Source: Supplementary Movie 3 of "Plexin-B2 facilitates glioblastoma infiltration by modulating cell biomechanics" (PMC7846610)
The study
The authors change Plexin-B2 levels in patient-derived human glioblastoma stem cell lines and test what the receptor does in tumour cell invasion, adhesion, movement and mechanics, in culture and in mouse brain transplants.

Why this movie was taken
It is part of a live-imaging comparison of cell movement. Three panels show line SD2 on laminin-coated glass-bottom dishes: left, control (Ctrl); middle, CRISPR/Cas9 Plexin-B2 knockout (PB2-KO); right, forced Plexin-B2 overexpression from a lentiviral cDNA (PB2-OE). Green is CellMask, a dye that labels the plasma membrane and so outlines the cells; it does not report Plexin-B2. A white circle, square and triangle in each panel mark cells selected for contour tracing; they are added graphics. The printed clock (hh:mm) runs from 00:00 to 01:30; the methods state one image every 3 min, so some video frames are probably repeats. Scale bars 50 µm.

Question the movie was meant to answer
Do the shape changes and movement of SD2 cells over 90 min differ, or not, between control, Plexin-B2 knockout and Plexin-B2 overexpression?

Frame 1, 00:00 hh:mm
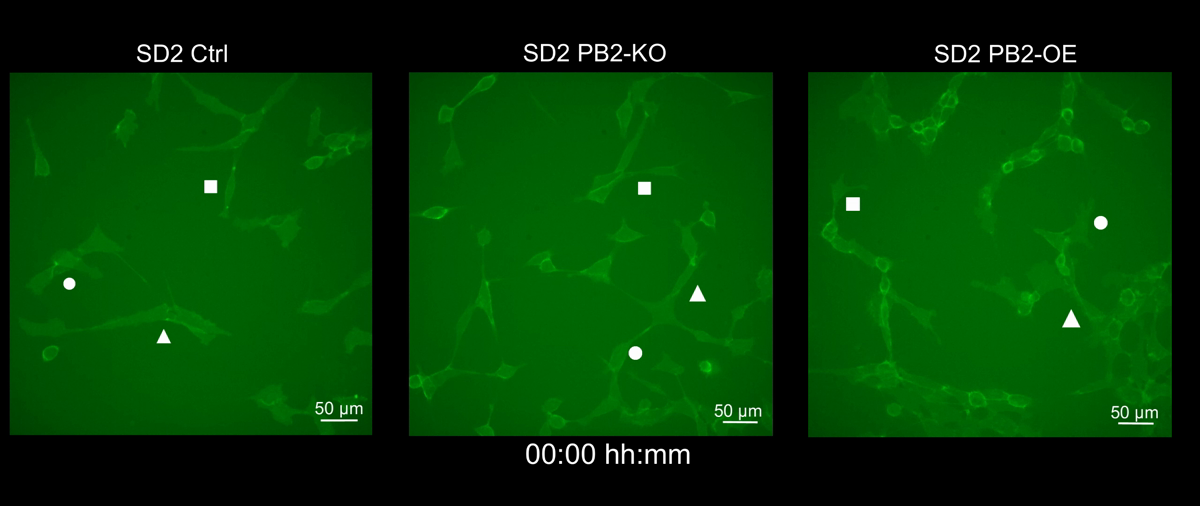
These glioblastoma stem cells crawl on laminin. Typically, integrins grip the matrix, actin pushes the leading edge forward and actomyosin pulls the rear along, while cell-cell adhesion sets whether cells travel alone or together. Plexin-B2 is a semaphorin receptor; in other work, plexins act through a GAP domain that inactivates Rap GTPases, and B-type plexins also recruit RhoGEFs that activate RhoA, so its dose could shift the balance between adhesion and contractility. The comparison asks whether removing or raising it changes how SD2 cells reshape and move over 90 min.

At the start, control cells are mostly spread and elongated, many of them separate, with tapered tails and broad, thin ends that suggest front-rear polarity. Knockout cells also spread and extend long, thin processes, some reaching neighbours, so Plexin-B2 is not required for attachment or process extension here. Overexpressing cells are arranged differently: many compact, rounded bodies sit in chains and clusters, although flat lamellae still extend from some. Their brighter CellMask rims probably reflect taller cells and apposed membranes seen edge-on, not receptor level. The chains could mean stronger cohesion, weaker matrix spreading or greater contractility, but local crowding could contribute, and one frame cannot show motility.

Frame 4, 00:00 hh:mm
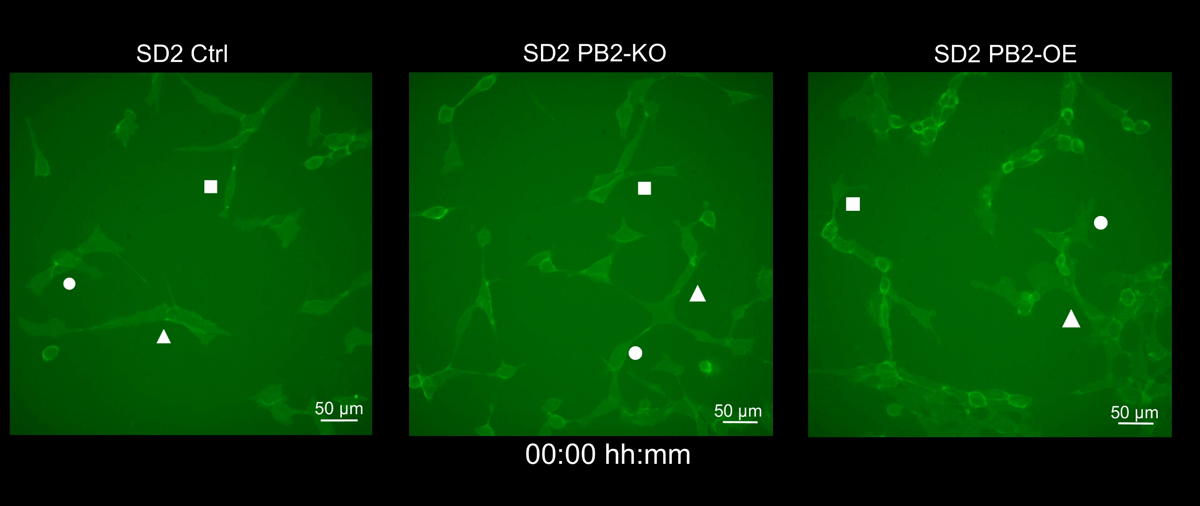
The cells have not visibly changed shape or position in any of the three conditions, and the clock still reads 00:00, so no biological time has passed: this is almost certainly the first image repeated. The stillness therefore cannot be read as slow or arrested movement, and it says nothing yet about whether Plexin-B2 dose affects motility.

The view does give a baseline for later comparison. In the control, what looks like one very long cell by the triangle is probably two or three cells joined end to end: a thin neck links the far lobe to the middle part, and bright membrane lines, as expected where cells overlap or touch, cross the broad end. A spread neighbour extends a fine process toward this strand without clearly reaching it, and the cell by the square is tied by a thin strand to the cells above. If these cells are migrating, broad ends would probably advance and tapered ends retract, but direction cannot be told from shape alone. The knockout cells keep their long processes, and the overexpressing cells keep their chains.

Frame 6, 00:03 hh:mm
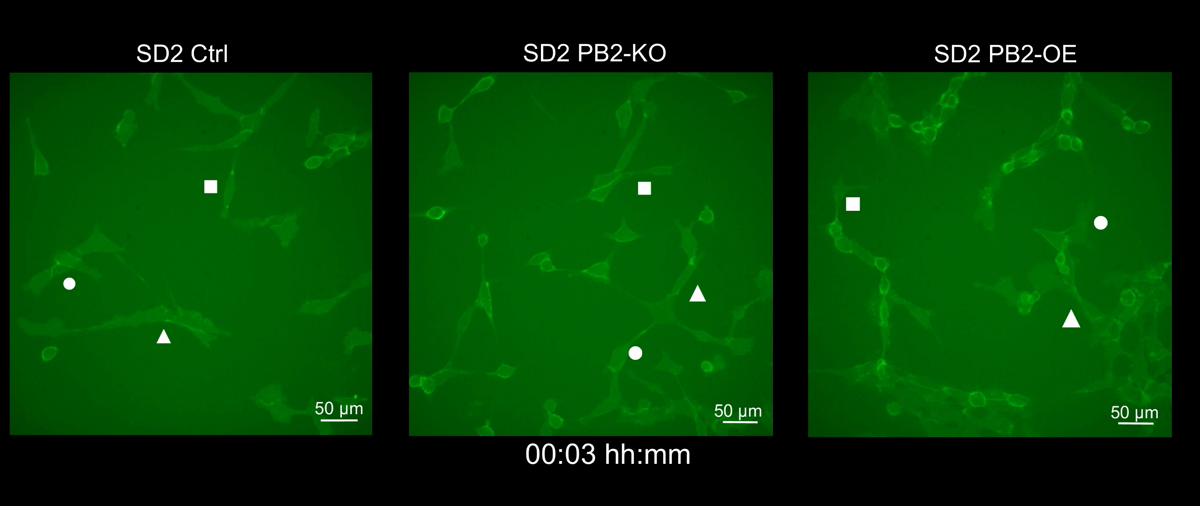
Over the first real interval, cells rework their edges without moving their bodies. In the control, the compact, spiky cell in the upper part of the field loses some of its jagged outline, and one end becomes a smoother, rounded lobe. The cells beside the circle subtly reshape their broad, thin margins. This fits local actin turnover, with protrusions forming and collapsing within minutes, whereas moving the cell body also requires adhesions to mature at the front and release at the rear. Those molecular steps are inferred, because CellMask shows only membrane outlines. The fine process reaching toward the long strand of cells by the triangle still does not clearly make contact, and there is no sign yet of rear retraction.

Knockout cells are already drawing in their finest extensions: the cell lying sideways beside the square shortens its forked tip, the cell above the triangle loses a short stub, and the small cell at the top of the left-hand chain rounds, although most long links remain. Overexpressing cells stay in chains. Three minutes is too short to rank motility by Plexin-B2 dose.

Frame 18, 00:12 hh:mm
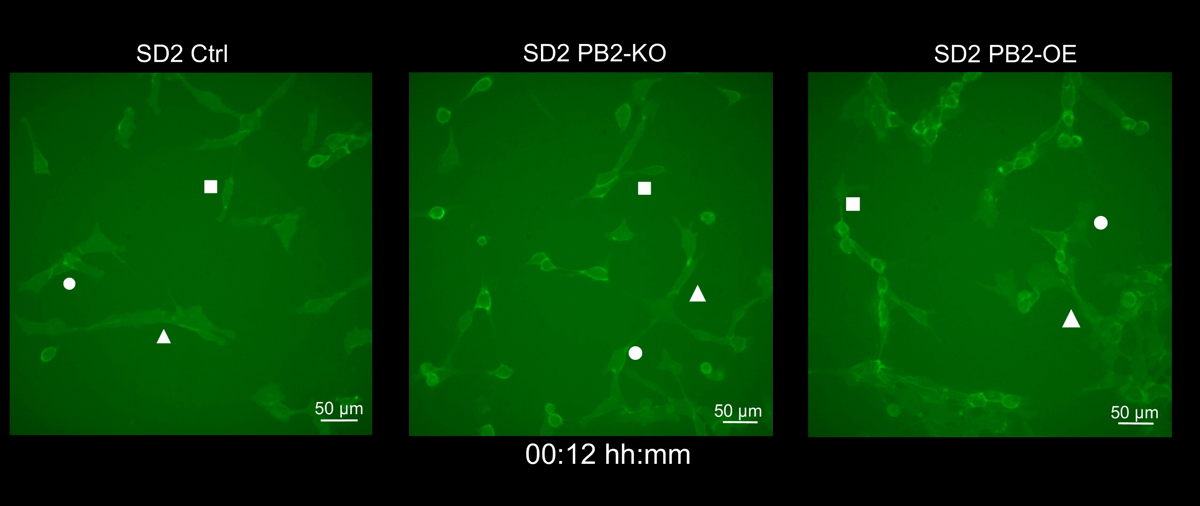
Knockout cells are retracting thin processes and rounding up, while bodies in all conditions have hardly moved. The small cell at the top of the left-hand chain loses its link by 00:09 and becomes an isolated round body, and in the upper corner the lowest cell's link to its neighbour parts between 00:09 and 00:12. The area the knockout cells cover falls by roughly a tenth by 00:09. Links go at different times and other thin processes nearby stay visible, so real retraction, probably by local loss of adhesion with actomyosin pulling the process in, explains this better than a focus shift alone. Two touching round cells at the field's edge shift from side by side to nearly stacked while staying in contact, so Plexin-B2 is not needed to hold that neighbour and the contact can pivot.

In the control, the ragged broad end by the triangle resolves into smoother, finger-like lobes, and the fine process that reached toward it from a neighbour shortens and fades. Covered area there hardly changes.

The overexpressing chains keep their order, with no clear cell exchange or escape. Twelve minutes still gives no ranking of motility.

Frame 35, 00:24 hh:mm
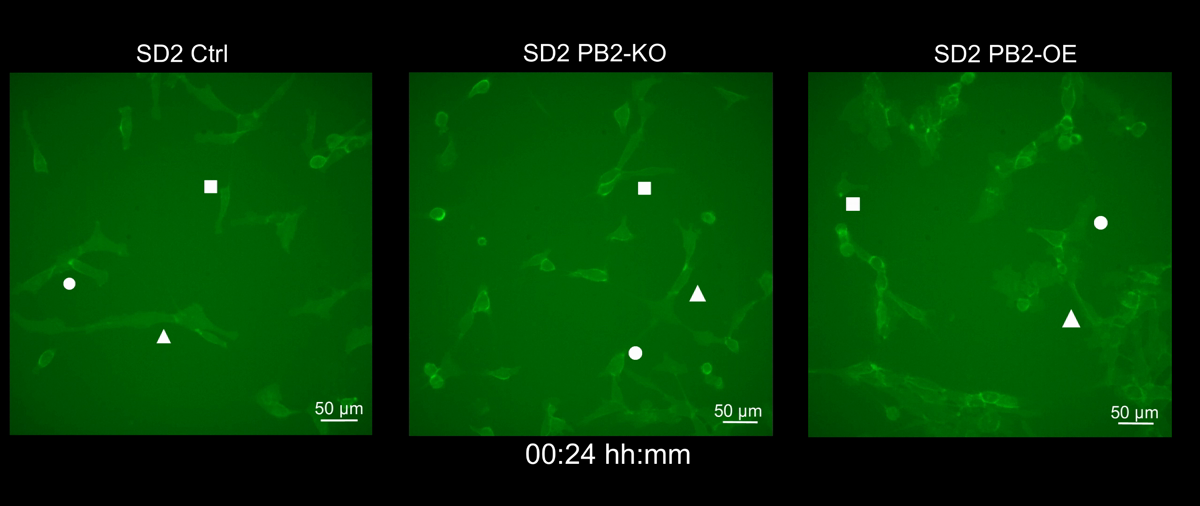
Overexpressing cells let go of neighbours and spread onto laminin. The flat cell by the square was tied to the end of its chain by a thin strand. Between 00:15 and 00:18 the strand disappears, leaving a bright spot at the flat cell's rear and a bright cap on the chain's end cell. At its other end, the same chain parts from the cell bundle below between 00:21 and 00:24, after that link had narrowed to a thread. Both fit a tether thinning and then snapping or being retracted, probably under actomyosin tension, so high Plexin-B2 does not lock contacts. In the upper cluster, a rounded cell gives way to a thin lamella, and the flat cell at the free end of the middle chain draws its margin into a point. These lamellae weaken the idea of poor matrix spreading, though softer rims suggest that focus contributes.

In the control, the cell by the square makes the first clear body movement, shifting about 15 µm away from the cells above: its lower end extends and its upper end follows, so front advance and rear release are coupled.

In the knockout, two central cells withdraw the thin link between them and a gap opens. One moving cell cannot rank motility.

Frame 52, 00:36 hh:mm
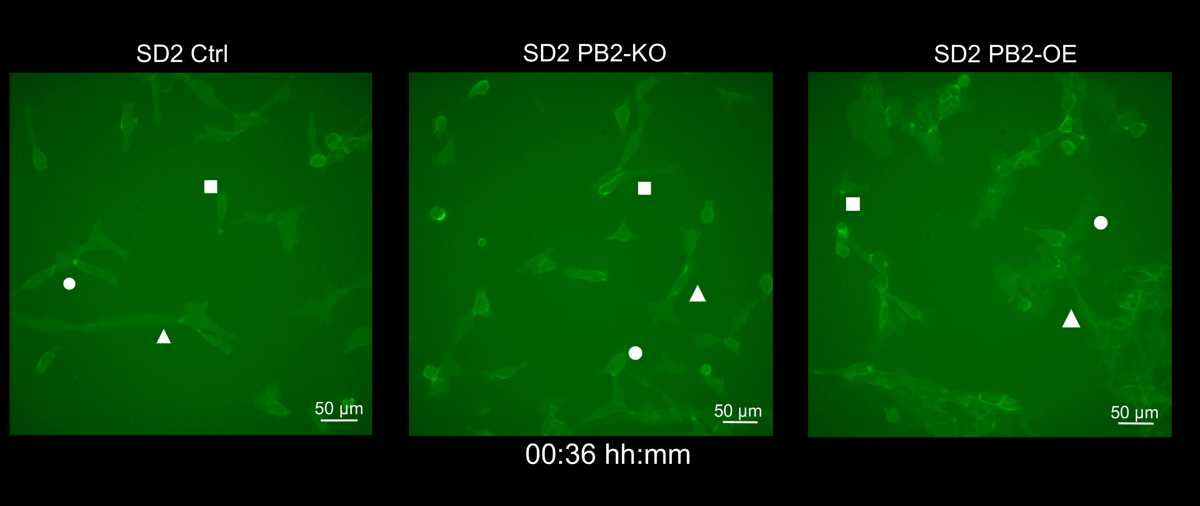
Overexpressing cells keep spreading onto laminin while staying joined. At the lower end of the chain by the square, now free of the bundle below, the last cell pushes out a faint, thin sheet that from about 00:30 reaches back toward that bundle, and another thin margin fills the space between the chain's two diverging arms. The chain holds its order. This looks like actin-driven protrusion at free edges while contacts within the chain persist, so high Plexin-B2 is compatible with both spreading and cohesion. The area these cells cover has grown by roughly a tenth or less since the start; rims soften again, so focus may enhance the sheets.

Knockout cells both spread and let go. A round cell above the triangle turns angular and elongates by 00:36, and the stacked pair flattens into a spiky patch, so rounding there was reversible. The star-shaped cell by the triangle, however, loses the long arm that joined it to its neighbour.

Control cells remodel too. A spindle-shaped cell near the far edge flattens into a several-pointed sheet, the compact cell below the long strand stretches into a spindle, and a small cell begins to stand apart beneath the strand's broad end. Their bodies move little.

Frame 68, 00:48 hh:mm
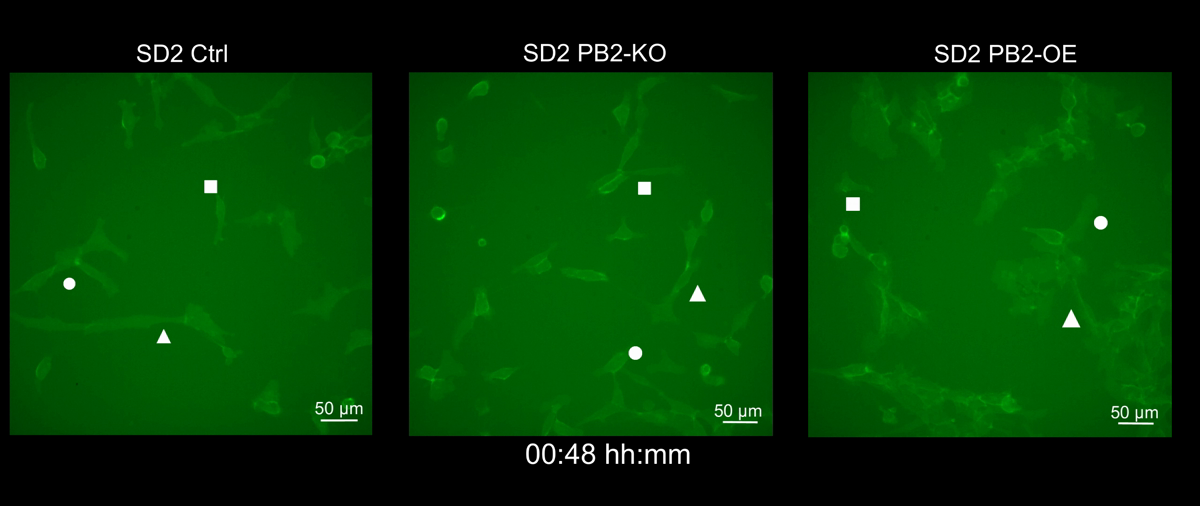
Two rounded overexpressing cells now lose their smooth, round form. The one below the apex of the middle chain is slightly irregular at 00:39, lumpy by 00:42 and clearly lobed by 00:48, without moving away. The lobes could be blebs, where pressure pushes membrane off a weakened actin cortex, or ruffles at the start of spreading; early cell death is also possible. The other, at the margin of the thin sheet near the triangle, loses its round rim between 00:39 and 00:42 and becomes a flatter patch continuous with that sheet, as expected if it spreads onto laminin. A neighbouring bottle-shaped cell keeps its sharp rim, so focus alone is unlikely to explain this. The sheet at the lower end of the chain by the square widens into a rounded lobe, still without pulling the chain after it.

In the control, the narrow lower finger at the triangle proves to be a separate small cell: it slides outward along its larger neighbour and from about 00:45 stands off its end, trailing thin strands. The spindle below the long strand advances about 13 µm. Knockout bodies mostly hold position, while the star-shaped cell shortens its arms further. Body movement is now clearest in the control.

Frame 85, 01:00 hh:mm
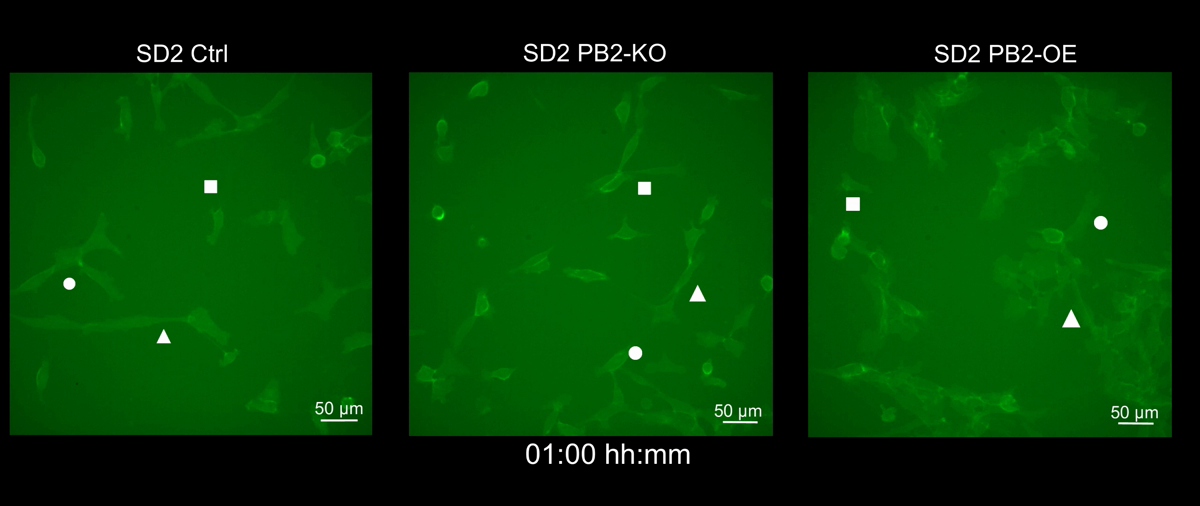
Plexin-B2 knockout cells hold their shapes and anchorage almost unchanged for these 12 min. The linked elongated cells beside the square keep their contact, the three-pointed cell below them keeps its processes, and the round cells stay put. Adhesion to laminin and existing contacts can therefore persist here without Plexin-B2, at least over this interval.

Control cells keep moving piecemeal. The cell by the square pulls in its upper end by about 12 µm while its lower end stays in place, which fits rear adhesion release and actomyosin contraction. The isolated spindle below the long strand moves on by about another 11 µm. The small cell by the triangle now stands clear of its larger neighbour, held only by thin strands.

Among overexpressing cells, the bottle-shaped cell near the circle withdraws its drawn-out neck between 00:57 and 01:00 and becomes an oval with a bright, continuous rim, so it is rounding up and not flattening. In the sheet near the triangle, gaps open between spread cells, leaving thin bridges, as if their contacts are under tension. The larger groups stay where they are, so clear body travel is confined to a few separate control cells.

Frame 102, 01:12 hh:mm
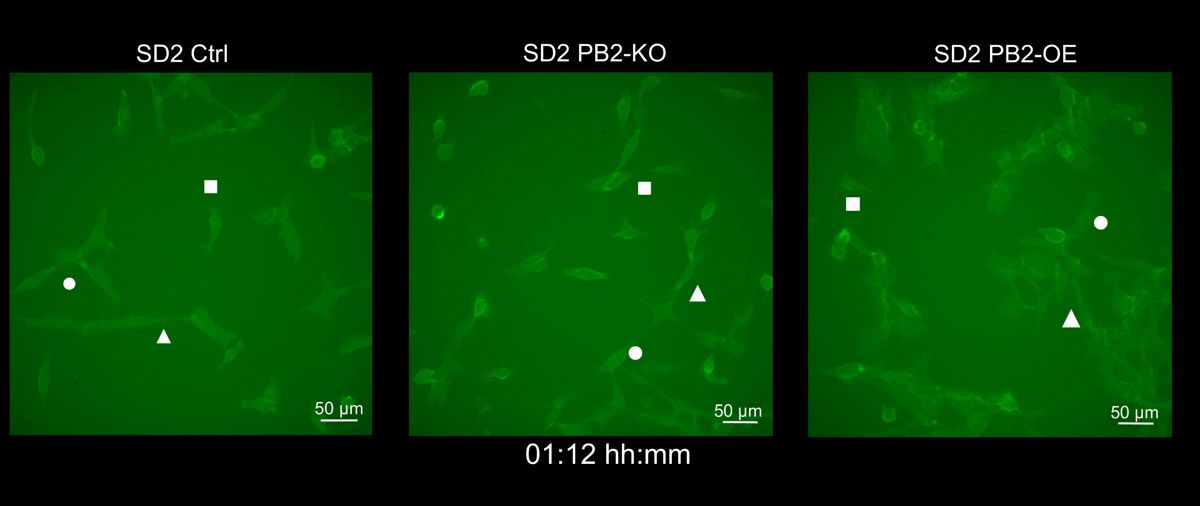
Some overexpressing cells now pull in what they had spread. In the upper cluster, a flattened cell gathers into a rounded body with a continuous membrane rim, faint at 01:03 and clear by 01:12, while its neighbours stay flat. Its cortex probably contracted as matrix adhesions loosened. Mitotic rounding is another possibility, but no division is visible. The thin sheet at the middle chain's free end draws back slightly and blunts. Retraction is not general: the sheet at the lower end of the chain by the square stays out. Near the triangle, the gaps between spread cells widen while thin bridges still join them. The oval cell near the circle draws one end into a short point.

In the control, the cell by the square changes from a stubby body to a teardrop, its lower tip extending by about 8 µm while its upper end stays put, so it kept its polarity and put out a new front at that end.

The knockout's quiet breaks at one contact. The cell lying sideways beside the square pulls in its rear between 01:06 and 01:12, leaving only a thread to its neighbours. Most other knockout cells hold position.

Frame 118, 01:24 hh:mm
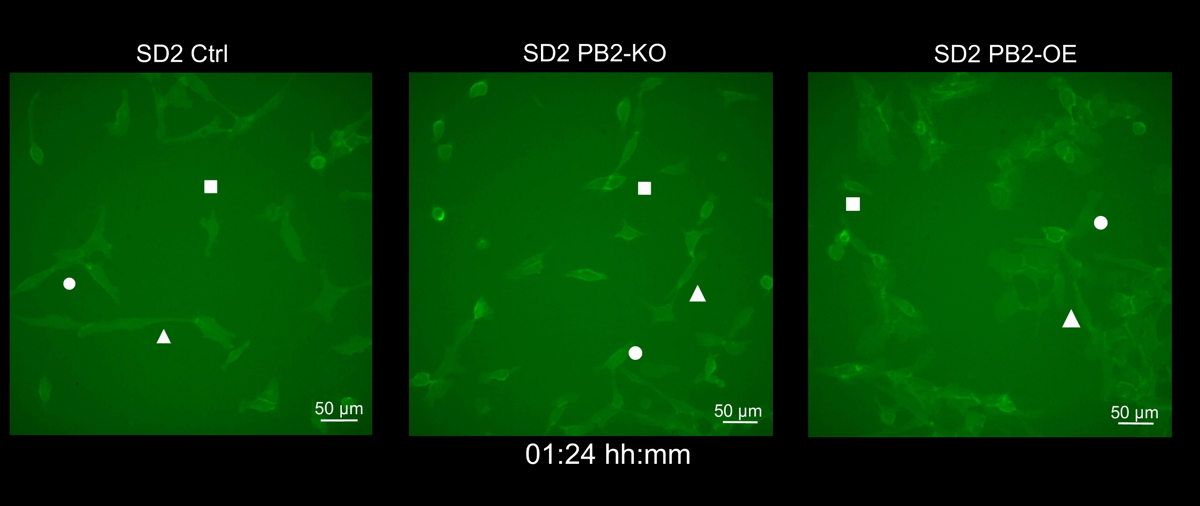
Control cells are now the most visibly active, and one of them completes a clear migratory step. The isolated spindle below the long strand releases its trailing end, which springs forward about 17 µm between 01:21 and 01:24 while the body advances; it now lies more than 50 µm from its starting place. Sudden shortening after a slow stretch fits rear adhesions giving way to actomyosin tension. The cell by the square turns its upper end into an angular, forked margin by 01:24 while its lower tip creeps slightly further. Above it, a long process of the upper cell network reaches a neighbour's tip by 01:24, apparently making a new contact.

Among overexpressing cells, the oval cell near the circle takes back its recent point and becomes more compact by 01:21, so that extension was transient and not a stable leading edge. The cells around it keep their arrangement.

In the knockout, the thread between the sideways cell and the pair beside the square fades away, so this cell is now separate, although it has hardly travelled. Most other knockout cells keep their positions. Separate control cells therefore move further than their knockout counterparts in these fields.

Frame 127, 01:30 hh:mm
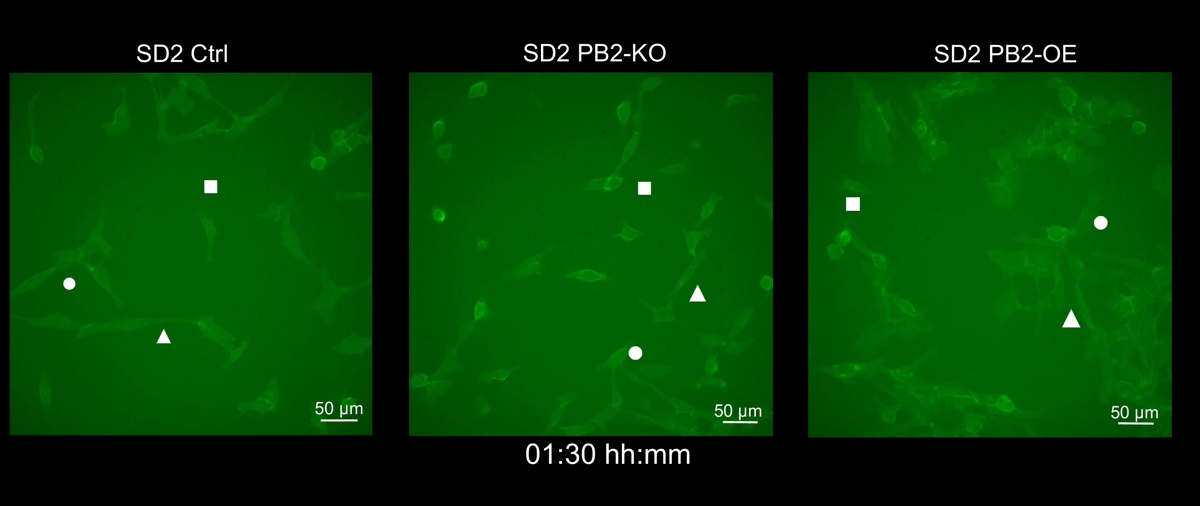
The cells end the recording still remodelling their margins. In the control, the cell by the square merges the forked lobes of its upper end into a single hooked end by 01:30, with its lower tip still tapered, so that respreading was transient, probably because the new protrusion did not gain lasting adhesions on laminin. This cell has nevertheless travelled about 60 µm since 00:00, roughly its own length, and the isolated spindle below the long strand more than 50 µm.

Knockout cells hold position. The pair by the square stays in contact, one of them slightly rounder, while the cell that left them remains apart, and the three-pointed cell is slightly more compact. Overexpressing cells stay grouped, but their chains are now flatter and less beaded; the sheet below the chain by the square is still spread, and a process from the bundle below reaches up beside it.

Over 90 min, cells in all three conditions protrude and retract, but in these fields some separate control cells also migrate, whereas the knockout bodies that could be followed mostly moved less than 20 µm and overexpressing bodies stayed within their groups. This fits reduced movement away from the control Plexin-B2 level, but crowding and few cells limit the claim.

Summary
Glioblastoma stem cells on laminin change shape when actin protrudes their edges and actomyosin retracts them, while adhesions to matrix and neighbours decide whether the body travels. Those molecular steps are inferred; CellMask shows only outlines. Control cells start spread and often separate, knockout cells spread with long processes, and overexpressing cells mostly compact in chains and clusters. By 00:12 several knockout cells have rounded and lost thin links, and covered area falls by roughly 15% by 00:18; some respread by 00:36, then most hold still, apart from one cell that detaches beside the square between 01:06 and 01:24. Among overexpressing cells, the chain by the square loses a tether at each end (00:15 to 00:18 and 00:21 to 00:24), and thin sheets spread from the groups, raising covered area by about 13 to 19% by 00:54. Some sheets later retract, but the chains end flatter and less beaded. Control cells remodel throughout with almost constant area, and some travel: the cell by the square moves about 60 µm, the isolated spindle below the long strand more than 50 µm, and a small cell slides off its neighbour by the triangle from about 00:45.

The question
In these fields the behaviours differ. Control cells keep changing position as well as shape. In a hand-chosen set, cell bodies moved a median of about 23 µm in control (9 cells), 6 µm in knockout (13) and 14 µm in overexpression (10) over 90 min. Knockout outlines change most in the first 15 min and then become steadier, while control outlines keep changing at a similar rate. Overexpressing cells spread in place within their groups. The movie therefore favours reduced travel after knockout, and less firmly after overexpression, where crowding may itself hold cells. The ranking is not secure: there is one field per condition, and automatic tracking of nuclei in the companion recording of this line gave median net displacements of about 8 µm in control, 12 µm in knockout and 8 µm in overexpression. Tracking across replicate fields at matched density is needed.

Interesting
First, knockout cells lose thin links at staggered times before 00:24, and one small body stays isolated to 01:30. Real retraction is likely, perhaps from weak process adhesion or from handling or light stress; confidence is moderate. In human neuroprogenitors, Plexin-B2 loss lowers cell stiffness and the force on focal adhesions (PMC8517024). A paxillin reporter, longer equilibration and a rescue line would test this.

Second, overexpressing chains flatten while neighbours largely stay together, even though outer tethers break. Overexpression in neuroprogenitors raises contractility and focal adhesion number (PMC8517024), which could strengthen both grip and pull; whether that applies here is a guess, and softening focus keeps confidence low to moderate. Confocal height measurements, cadherin imaging and a GAP-dead mutant at matched density could separate these.

Third, separate control cells advance in steps: the isolated spindle stretches, then its trailing end springs in about 17 µm within 3 min while the body advances. Rear adhesion release may set the pace, and both a low and a high adhesion state could slow it. I am fairly sure of the behaviour, not the cause. Adhesion imaging, laser cutting of the rear and varied laminin density would test it.

